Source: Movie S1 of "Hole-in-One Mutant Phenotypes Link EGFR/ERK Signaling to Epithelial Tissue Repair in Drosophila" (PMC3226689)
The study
The authors wound the ventral epidermis of living stage 15 Drosophila embryos with a laser, film what follows, and compare control embryos with embryos mutant for a gene picked up in an earlier screen for wound healing defects.

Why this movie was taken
It is the control recording, to be set beside a matching mutant recording. The embryo is e22c>cherry-moesin: the driver e22c-gal4, strongest in the ectoderm, expresses cherry-moesin, which labels actin. One channel is shown in grey, in a single panel. Each frame is a spinning disc confocal projection of 23 slices (23 µm in total), taken every 1 min at 25°C. The first time point (0 min) was taken just before wounding; the printed clock runs from 0 to 221 min. Arrows on some frames were added by the authors. Scale bar 20 µm.

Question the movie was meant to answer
After a laser wound in a control embryo, what happens to the wound and to actin in the surrounding epidermis, where, and over what time?

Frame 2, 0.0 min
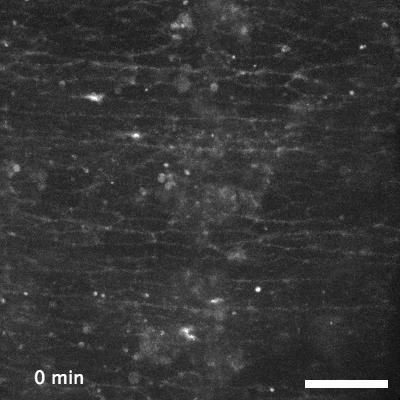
The ventral epidermis of a stage 15 embryo is a single sheet of epithelial cells held together by adherens junctions, with cortical actin lining their borders. Cherry-moesin binds F-actin through moesin's actin-binding domain, so its signal reports where filaments are concentrated, chiefly at the cell cortex and in protrusions. The laser will break this sheet. In other studies of embryonic epidermis, cells at a wound edge assemble an actomyosin cable, joined from cell to cell through their junctions, and extend filopodia and lamellipodia; cable contraction and protrusive crawling and zippering then close the hole without needing cell division. This control will show how that actin response normally unfolds, as a reference for the mutant.

Now, just before wounding, the epithelium is continuous and at rest. Its actin lies in faint, thin lines running mostly parallel and meeting at shallow angles, as expected of borders between strongly elongated cells. No border stands out as a cable, and no gap interrupts the sheet. The hazy patches and clustered round bodies a few micrometres across probably lie partly beneath the epidermis, since the projection spans 23 µm; some could be haemocytes carrying engulfed debris. The few intense spots are local actin accumulations or labelled debris of uncertain identity, present before any injury.

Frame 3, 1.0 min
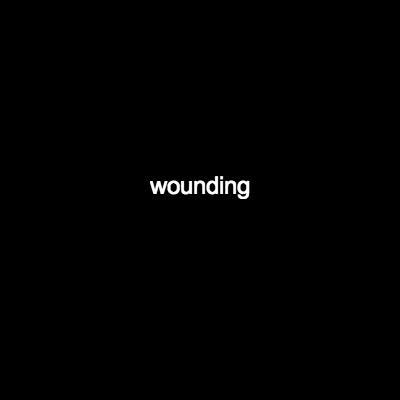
The epidermis is being wounded at this point, but the authors put a title card here in place of an image, so the tissue's first response goes unrecorded. The blank says nothing about actin, and the true interval between the resting sheet and the first wounded image may not be exactly one minute.

In other work on fly epithelia, laser ablation destroys cells and cuts their junctions within seconds. The surrounding sheet, which is under tension, then recoils and widens the gap, while calcium floods the damaged cells and spreads as a wave into their neighbours. Calcium entry is thought to help trigger actin and myosin assembly at the new edge. Similar events probably occur here, unseen. The next image of the tissue should therefore show a hole already opened, and its starting size will reflect both the cells killed and any elastic recoil.

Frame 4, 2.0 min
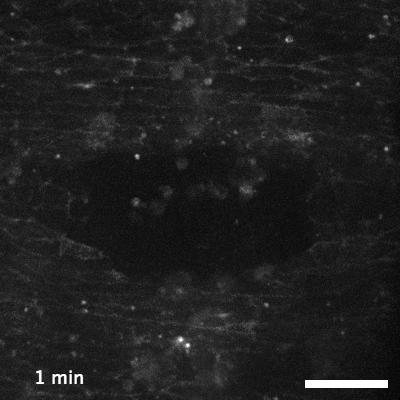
The laser has broken the epidermal sheet, leaving a roughly oval gap about 60 µm long and 30 µm wide by the movie's own clock of 1 min (the title card took up no clock time). Its long axis follows the elongated cells. Inside it the cortical actin lines are gone, and borders at its lower flanks slant around the opening. Bleaching by the laser could exaggerate the dark area, but the surrounding tissue shows a real hole: compared with the intact sheet, landmarks around the gap have moved outward by about 2 to 4 µm, up above it, down below it and away on both sides. The sheet was therefore under tension and recoiled, although the shift is too small to account for most of the gap, so the larger part was probably destroyed cells.

The edge cells have not yet built a visible cable: cherry-moesin shows only faint, broken segments along the margin, no stronger than borders farther away, and no clear protrusions. Assembling a cable means recruiting and aligning actin and myosin, which in other embryonic wounds takes minutes. The dim round bodies in the gap are probably remains of killed cells, or haemocytes or deeper tissue now exposed.

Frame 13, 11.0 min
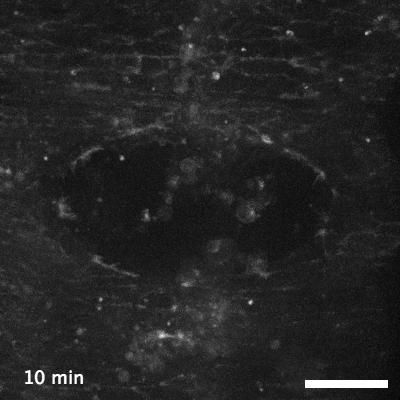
The surviving edge cells are now concentrating F-actin along the side facing the gap, the first stage of building a cable. By 10 min on the clock, cherry-moesin marks bright, smooth arcs along both upper shoulders and the lower left flank, clearly stronger than most borders farther back. Short patches came first, at the lower left and the pointed ends by about 4 to 6 min; the upper arcs followed from about 6 to 7 min. The ring is still discontinuous, with weak stretches between arcs, so neighbouring cells are probably assembling actin locally before linking it. At the left end, a spiky clump at 7 to 9 min could be early protrusions.

The wound has barely begun to close. It grew to about 69 by 36 µm at 8 to 9 min and measures roughly 66 by 36 µm at 10 min. This growth is not continuing recoil: the surrounding tissue, which sprang outward at first, moved about 1 µm back toward the gap over the same minutes. Damaged edge cells were probably lost or pulled back instead. Myosin is unlabelled, so whether the arcs already contract is unknown. Round bodies within the gap have shifted and some have brightened; they could be haemocytes or dying cells.

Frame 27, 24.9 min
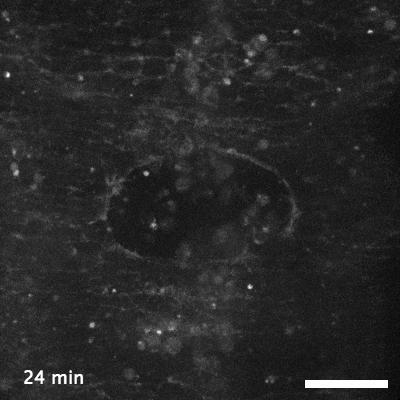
The edge cells have linked their separate actin arcs into a nearly continuous cable, and the wound has begun to close. By 15 to 17 min on the clock, cherry-moesin traces both ends and much of the flanks. The cable is still weak along the lower margin and mid-upper edge, where hazy round bodies partly obscure it.

The gap shrinks steadily from about 64 by 36 µm to 46 by 27 µm, roughly halving its area, with its ends coming in at a combined 1 to 1.5 µm/min. The tissue on both sides follows it inward by a similar 3 to 4 µm. The smooth, rounded edge fits a contracting purse-string, probably driven by myosin II, although crawling could contribute.

The edge cells also put out short actin spikes, from about 12 to 13 min at the upper left and at 15 min on the right end. The authors' arrows at 12 to 15 min point at these spikes, which project into the gap and are probably filopodia; from about 22 min they form a dense tuft at the upper left. The strands pointing away from the left end may instead be lateral borders drawn inward where neighbouring cells anchor the cable through their junctions.

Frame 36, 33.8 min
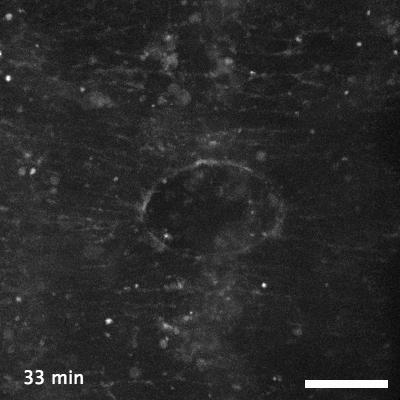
The edge cells have filled the cable's mid-upper break and keep drawing the wound closed. Cherry-moesin traces one continuous upper arc by about 28 min on the clock, and by 33 min a thin line also follows most of the lower margin, though actin remains uneven around the ring.

The gap shrinks from about 46 by 27 µm to 34 by 23 µm, losing roughly a third of its area. The ends still approach at a combined 1.2 to 1.3 µm/min, but the flanks at only about 0.5 µm/min, so the wound rounds up, as expected if line tension pulls hardest on the most curved stretches. The left end appears to move farther than the right, but the whole field drifts the same way by 1 to 2 µm; allowing for that, the two ends advance by about 7 and 5 µm.

Actin strands fan out from the left end, clearest at 26 to 28 min, supporting the idea of lateral borders pulled inward by the cable. The spiky tuft of probable protrusions at the left edge is still present at 30 min, where the authors place an arrow, and gives way to a smoother, thicker arc by 33 min. Hazy signal inside the right end could be a lamellipodium or a haemocyte.

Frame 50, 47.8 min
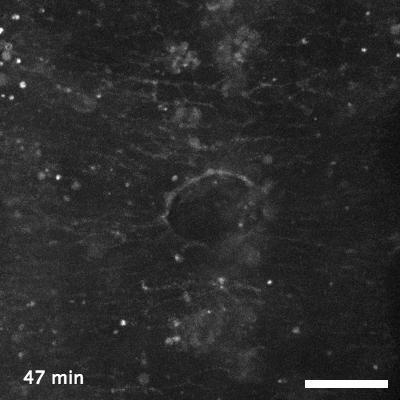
The edge cells keep drawing the wound closed, but more slowly as the ring shortens. The gap falls from about 34 by 23 µm to 25 by 18 µm, losing nearly half its area, and its ends approach at a combined 0.7 µm/min, down from about 1.2. Less edge tension, or rising resistance from the stretched sheet, could explain this.

Cherry-moesin now marks a thick, continuous arc around the upper left. The lower margin keeps only a thin line with short fragments, and hazy signal and mobile spots obscure the right end. The ring has therefore become more lopsided, though focus may contribute. The left end is pulled into a corner where a faint strand runs back into the sheet, as expected where a lateral border anchors the cable. Actin spots to the left shift more than those to the right, but tissue far above and below the wound drifts the same way by about 1.5 µm. With that drift removed, the sheet moves in by little more than 1 µm from each side, so the uneven cable is not matched by uneven pulling.

The granular round clusters above the wound, possibly haemocytes, change shape and position but do not enter the gap.

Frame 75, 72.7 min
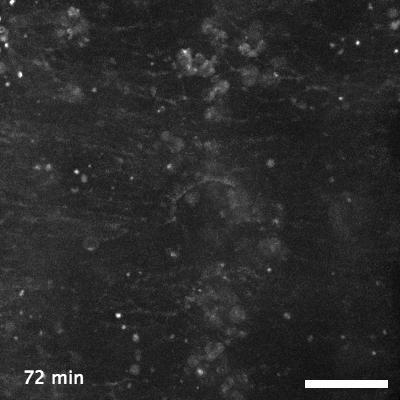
The edge cells continue to draw the wound closed, but slowly, and their cable looks weaker. The gap narrows from about 25 µm to roughly 19 µm by 60 min on the clock, near 0.5 µm/min. After that its right and lower limits are too obscure to measure, and the apex of the upper arc has advanced only about 2 µm in the whole interval.

The upper arc stays continuous until about 60 min, then becomes dimmer, grainy and patchy by 68 to 72 min. The cable may be losing F-actin or tension as it shortens, but distant cell borders fade too, so focus or bleaching probably contributes. The fuzzy fringe on the upper left arc could be short protrusions.

Rounded, cell-sized bodies now overlie or underlie the right half of the gap. They belong to a shifting column crossing the long axis of the epidermal cells, probably haemocytes along the ventral midline. Whether they have been recruited to the wound or are merely passing beneath it is unclear.

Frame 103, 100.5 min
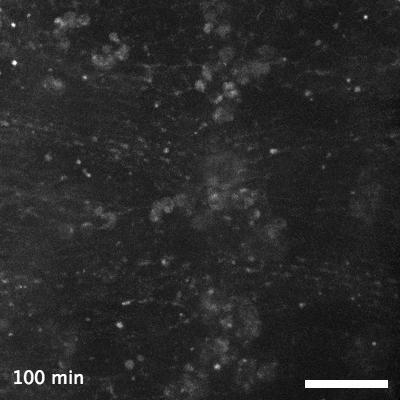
The edge cells reduce the wound to a small hole, and their actin cable then fades from view. Cherry-moesin still marks the upper arc at 77 min, and at about 83 to 85 min a faint, nearly closed outline surrounds a darker centre of roughly 15 by 10 µm. Traces of the arc last until about 87 to 89 min and none is traceable by 91. The arc loses more than half its contrast after 60 min while borders elsewhere lose less than a third, so bleaching alone does not explain the fading; the edge cells are probably dismantling the cable as the hole nears closure.

The surrounding epidermis now looks gathered in. From about 87 min, borders and short actin streaks on all sides tilt 10 to 20 degrees out of their former parallel course and point at the wound, as expected of a sheet puckered by closure. Rounded cells and haze cover the site, however, and the margins are not seen meeting, so sealing is unproven.

The rounded cells, probably haemocytes, become more mobile. One cluster above the wound travels about 20 µm sideways off the midline, mostly after 81 min. Such spread fits normal late-embryonic dispersal, whereas a group lingering at the old left margin could be clearing debris. Rows of short actin puncta also appear above and below the wound by 95 to 100 min; they could be early denticle actin or fragmented borders.

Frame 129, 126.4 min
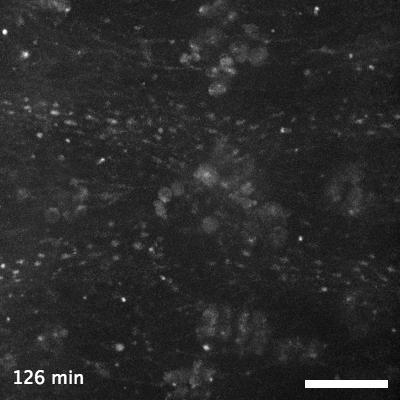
The ventral epidermis is resuming normal development around a puckered wound site. The rows of F-actin puncta strengthen, most clearly from about 117 min, into two bands roughly 35 µm apart, either side of the wound along the body axis. Their regular placement and brightening favour denticle precursors over fragmented borders. In other work, these cells place their actin bundles at the back of the cell, where they mould the cuticle's denticles (PMC4890672).

The sheet still converges on the wound from every side: short streaks and borders above, below, left and right of it point at a common centre, and both bands bend toward it on the left and, more gently, on the right. This radial pattern is best explained by closure having dragged in the sheet from all round, though segment pattern could contribute to the bend. No actin cable or open margin reappears, which fits closure, but margin contact remains unseen.

A compact bright focus about 5 µm wide sharpens within the haze over the wound by 122 min; it could be residual edge actin at a closing point or a debris-laden haemocyte. The rounded cells at the old left margin stay put while probable haemocytes beyond the wound disperse or rearrange, so they may be held there clearing debris.

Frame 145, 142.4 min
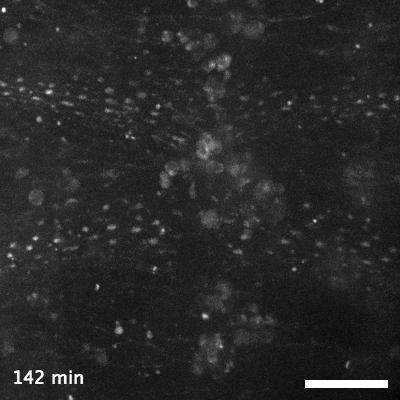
The epidermis keeps building its denticle pattern while probable haemocytes stay over the repair site. The actin puncta sharpen within both bands, especially left of the wound, supporting denticle precursors. The bands remain about 35 to 37 µm apart and shift together by roughly 4 to 5 µm, mostly embryo movement or drift rather than wound contraction. The actin streaks that point at the wound sharpen, most clearly at its upper left from about 131 min; they may be distorted denticle cells or borders drawn in during closure.

The compact focus enlarges to about 6 µm and, by 131 to 134 min, resolves into a lobed, granular body with dark inclusions. This makes a debris-laden haemocyte more likely than the residual edge actin suggested earlier. The cells at the old left margin stay beside it, consistent with clearance. A dimmer rounded cell leaves the cluster above and moves about 4 to 5 µm toward the wound between 134 and 137 min, then stalls, while a round body on the opposite side slips about 4 µm away from the wound toward the lower band. One short approach, with another cell leaving, does not establish recruitment.

No cable or gap reappears, but sealing remains hidden.

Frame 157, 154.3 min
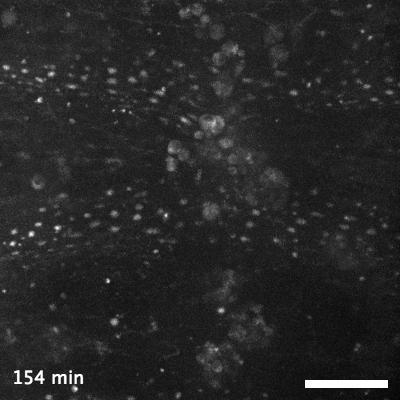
The denticle-forming cells keep gathering F-actin, and haemocyte-like cells stay at the repair site. The puncta become rounder and more distinct, including a few nearer the midline between the left and right parts of each band, so patterning is reaching the tissue around the wound. Both bands shift together by about 3 to 4 µm, partly in a small step between 148 and 150 min, most likely embryo movement. The upper band moves slightly farther, so the two separate by about 1 µm; that small widening argues against renewed wound contraction. Tilted streaks at the wound's upper left persist, so the epidermis there has not relaxed back into straight rows.

The granular body becomes two-lobed with a rounder dark inclusion, probably a phagocytic vacuole, and a small round body appears beside it by 152 min. A cell well away from the wound shows a similar inclusion, so such vacuoles are not specific to wound debris. The cells at the old left margin travel with the epidermis, while probable haemocytes farther up rearrange and spread. No cable or gap reappears.

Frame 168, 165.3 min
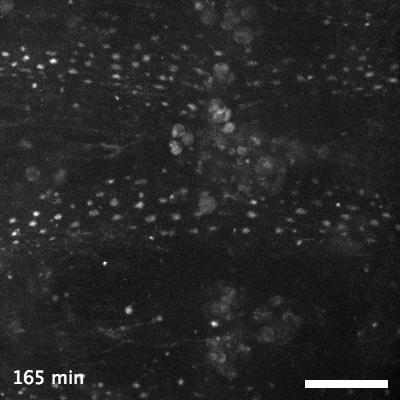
The epidermis holds its repaired-looking arrangement and keeps building denticles, while probable haemocytes do most of the moving. F-actin puncta form cleaner rows, with distinct ones now reaching in from the left toward the midline in the lower band. Both bands shift together by roughly 3 µm with little change in spacing, so this is again embryo movement. The tilted streaks at the wound's upper left persist.

The granular body and the trio at the old left margin travel with the epidermis, as expected if they are anchored there. A small round body closes the last micrometre or so and abuts the granular body from about 158 to 160 min; contact could precede engulfment, but no uptake is visible.

Above the wound, a ring-like cluster compacts and, mainly after 160 min, appears to move about 6 µm nearer to the granular body. Another cell moves steadily about 8 µm back toward the midline, while a cluster below loosens outward. These opposing paths suggest ordinary patrolling as much as recruitment. Sealing remains hidden.

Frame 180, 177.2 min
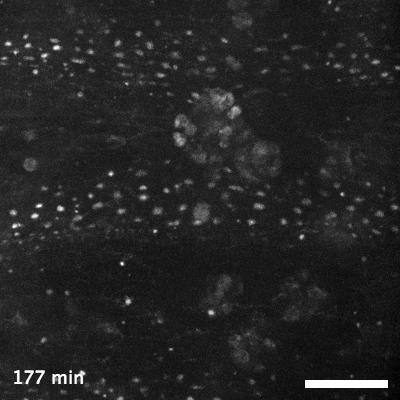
Probable haemocytes are consolidating over the repair site while others leave it, and the epidermis keeps patterning. The cell that had approached from above elongates by 167 min and is no longer separate by about 169 to 171; the granular body broadens on that side, so the cell has probably joined it. That movement toward the site makes clearance more plausible.

By 177 min the enlarged granular body, the trio and smaller round bodies surround a hazy mass about 15 to 17 µm across. This could be a cluster of phagocytes or one large, debris-filled one; without a membrane outline, neither is settled. Meanwhile, haze beside the wound extends laterally and gathers into a cluster farther away, and the cell on the lower band rounds up and moves about 4 µm away from the wound.

The denticle puncta stay sharp. The bands separate by roughly 1 µm, which may reflect slight stretching or embryo movement. No open margin or cable reappears, but sealing remains hidden.

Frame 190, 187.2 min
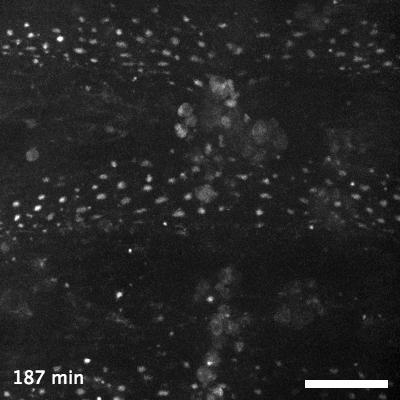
The probable haemocytes at the repair site are regrouping rather than consolidating further. The lower rim of the hazy mass breaks into small separate bodies, mainly from 182 min, so a loose group of cells and debris now fits better than one large phagocyte. The small round body becomes irregular and tucks beneath the granular body, as if being drawn in, but engulfment cannot be resolved. The trio simply moves with the epidermis.

Relative to the epidermis, the cell on the lower band moves about 2 µm back toward the wound and develops a ragged outline, perhaps from short protrusions. Farther below, a cluster moves roughly 7 µm toward the midline, where more rounded cells come into view and form a column. Such reversals look more like patrolling along normal routes than sustained wound recruitment.

The denticle-forming cells retain their actin puncta, and more are visible near the midline, partly because the haze thins there. Their bands shift together by about 2.5 µm with nearly constant spacing. No cable or gap reappears.

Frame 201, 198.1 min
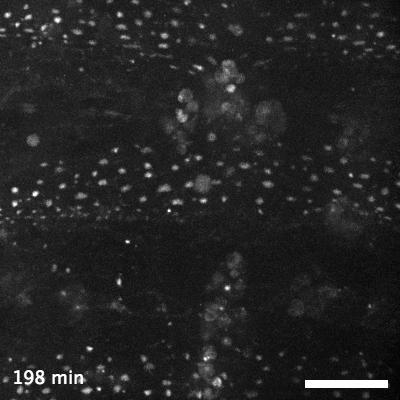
Probable haemocytes keep reshuffling at the repair site as the epidermis patterns around them. From about 191 min, the small body beneath the granular body becomes a compact, rounder bright spot with a clearer gap, so the last note's hint that it was being drawn in now looks unlikely. The granular body itself narrows into several lobes. Dim rounded bodies from below the hazy mass appear to shift several micrometres, and by 194 to 198 min a group lies just beneath the trio at the old left margin, which still travels with the epidermis. They could be phagocytes or debris.

The cell on the lower band rounds up again and moves with nearby puncta, whereas a hazy cluster beyond the wound moves about 6 µm away relative to the epidermis.

The denticle-forming cells retain distinct actin puncta. Their upper band shifts about 4 µm and the lower about 3 µm, so spacing widens by roughly 1 µm, probably through slight stretching or body movement. No cable or gap reappears.

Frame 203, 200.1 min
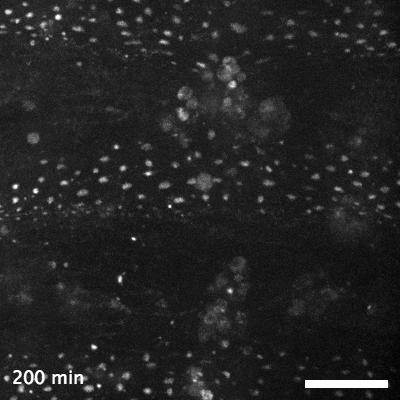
Haemocyte-like cells below the repair site are now separating, while the wounded epidermis itself barely changes. The lowest group in the midline column edges away between 198 and 199 min, then moves about 3 to 4 µm farther by 200 min, down and to one side, leaving a gap behind it. The rest of the column slips only about 1 µm the same way, while the epidermis shifts roughly 0.7 µm in the opposite direction. The long step in one group suggests migration or release of a contact. The slower slip could be internal tissue sliding under the epidermis, perhaps through early muscle contractions.

At the repair site, the trio and granular body travel with the epidermis. The dim group beneath the trio thins to about two bodies, so its assembly was loose or transient, though focus could contribute. The denticle-forming cells keep their puncta and spacing. No cable or gap reappears.

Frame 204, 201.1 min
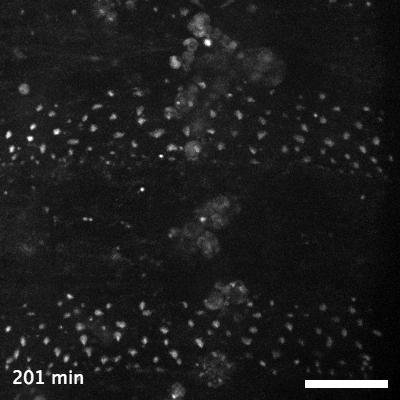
The whole embryo has probably jerked, and the repaired epidermis was carried along intact. In one minute the denticle-forming cells shift about 12 µm along the body axis, far more than in any earlier step, taking the band above the wound out of view. The two bands still visible keep nearly the same spacing, so this is bulk displacement rather than local stretch. It fits a muscle twitch, expected at about this age, though slippage of the embryo is possible.

The probable haemocytes do not follow exactly. The cell on the band below the wound lags by about 4 to 5 µm, crossing onto the next row of puncta; the granular body shifts sideways by a similar amount, and the trio rearranges. Hazy clusters to one side of the midline disappear, perhaps into another plane. Internal tissue has therefore slipped against the epidermis, so these displacements need not be migration, and firm anchoring of the granular body now looks less likely.

No gap or cable appears at the wound after the jolt, which fits a sealed sheet without proving it.

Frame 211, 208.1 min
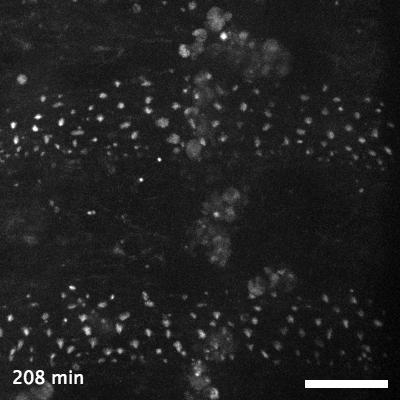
The repaired epidermis stays intact and largely quiet, while a pair of probable haemocytes below it moves fast. The pair lies just above the lower denticle band. It touches or nearly touches the base of the midline column by 206 min, then heads sideways about 4 to 5 µm/min until 208 min. Neither the column nor the nearby puncta follow, so this is probably active migration rather than tissue slip. In other work, haemocytes repel one another on contact, which could explain the departure. A granular cluster on the lower band moves about 4 µm up the midline relative to the epidermis.

Both bands drift together by about 2 to 2.5 µm. The 12 µm jerk has not reversed, so slippage or a lasting change of posture now fits better than a brief twitch. The granular body shifts nearly 3 µm sideways across the repair site. Two signals near the midline, previously elongated, look rounder and larger by 206 min; they may be denticle actin or haemocytes beneath. No gap or cable reappears.

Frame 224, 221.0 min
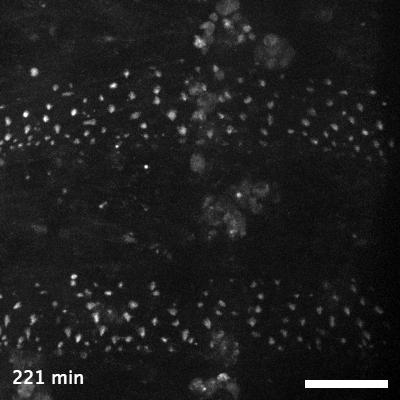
The repaired epidermis ends the recording in normal development, while probable haemocytes keep rearranging beneath it. The denticle bands shift together by about 2.5 to 3 µm, with their largest step between 212 and 214 min, so this is again bulk movement. The two enlarged signals near the midline travel with the puncta and become compact again, favouring denticle actin over haemocytes.

The fast pair keeps heading sideways and fades by 217 min, probably leaving the imaged depth. After about 217 min the midline column draws together: its upper part moves sideways while its lower part catches up. The round cell below the upper band separates from it by about 4 µm, opposite to epidermal drift, which suggests active migration. Haze beside the repair site becomes a rounded, vesicle-filled body about 10 µm across, possibly one phagocyte.

Overall, edge actin appeared as patches from about 4 to 6 min and as arcs by 10, and formed a nearly continuous ring by 15 to 17 min. It last outlined a small hole of about 15 by 10 µm near 83 to 85 min and was gone by 91. The sheet then pointed in at the site from all sides and made denticles around it. No gap or cable returns, but final sealing was never seen.

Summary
The ventral epidermis is a sheet of elongated cells joined by adherens junctions and held under tension. When the laser broke it, the surrounding tissue recoiled by 2 to 4 µm, and the surviving edge cells rebuilt continuity by concentrating F-actin along the gap. At 1 min, the hole measured about 60 by 30 µm, with no visible cable. Cherry-moesin formed patches from 4 to 6 min, separate arcs by 10 min, while the hole widened to about 69 µm, then a nearly continuous ring by 15 to 17 min, with short spikes, probably filopodia, from 12 to 13 min. The wound shrank to 46 by 27 µm by 24 min, 34 by 23 µm at 33 min and 25 by 18 µm by about 47 min, then closed more slowly. This fits a contracting purse-string, probably powered by unlabelled myosin II, with possible help from protrusions. The cable weakened after 60 min, outlined a hole of roughly 15 by 10 µm at 83 to 85 min, and was untraceable by 91. From about 87 min, borders and streaks on all sides pointed at the site, as in a puckered, closing sheet. From about 95 min, the epidermis gathered actin into probable denticle precursors, while rounded cells, probably haemocytes, occupied or passed the repair site. No gap reopened through 221 min.

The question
Largely. After wounding, actin accumulates specifically at the edge of the gap, first as arcs (by 10 min), then as a nearly continuous ring (15 to 17 min), and the wound shrinks as that ring shortens. The 33 min frame shows this best, beside the faint cell borders at 0 min. Closure is measurable to about 47 min, across the width to 60, and approximately again at 83 to 85. The loss of the ring by 91 min and the radial pattern that follows suggest closure at around 90 to 100 min; the frames at 142, 187 and 221 min show no cable or gap. Three things stay unresolved: the first response, the exact moment of sealing (hidden by overlying signal), and whether contraction or protrusion did the work. One embryo gives no measure of variability.

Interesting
1. Denticle bands flanking the wound lie about 35 µm apart at 126 min and roughly 40 µm apart by 198, whereas the next pair, visible at 221 min, is nearly 50 µm apart. Closure may have shortened the wounded segment, though segments may differ naturally. The slow widening is not clearly wound-specific, because the next segment lengthens at a similar rate when both can be measured. Confidence is low to moderate. Measure the same segments in unwounded embryos, and in this one before and after wounding.

2. Rounded cells with vacuole-like inclusions stay near the repair site for over an hour, while others come and go. They may be haemocytes clearing debris, but similar cells lie elsewhere, similar clusters sit away from the wound in the companion mutant recording, and internal tissue slips. Confidence is moderate for identity, low for recruitment. Label haemocytes and dying cells separately and track them with and without wounding.

3. The ring becomes lopsided, with a thick upper left arc and thin lower margin, yet once drift is allowed for, the sheet moves in by about the same amount from left and right between 33 and 47 min. Actin density may therefore not report local pulling force. Focus and overlying haze make confidence low. Image myosin and cut cable segments by laser, comparing recoil.

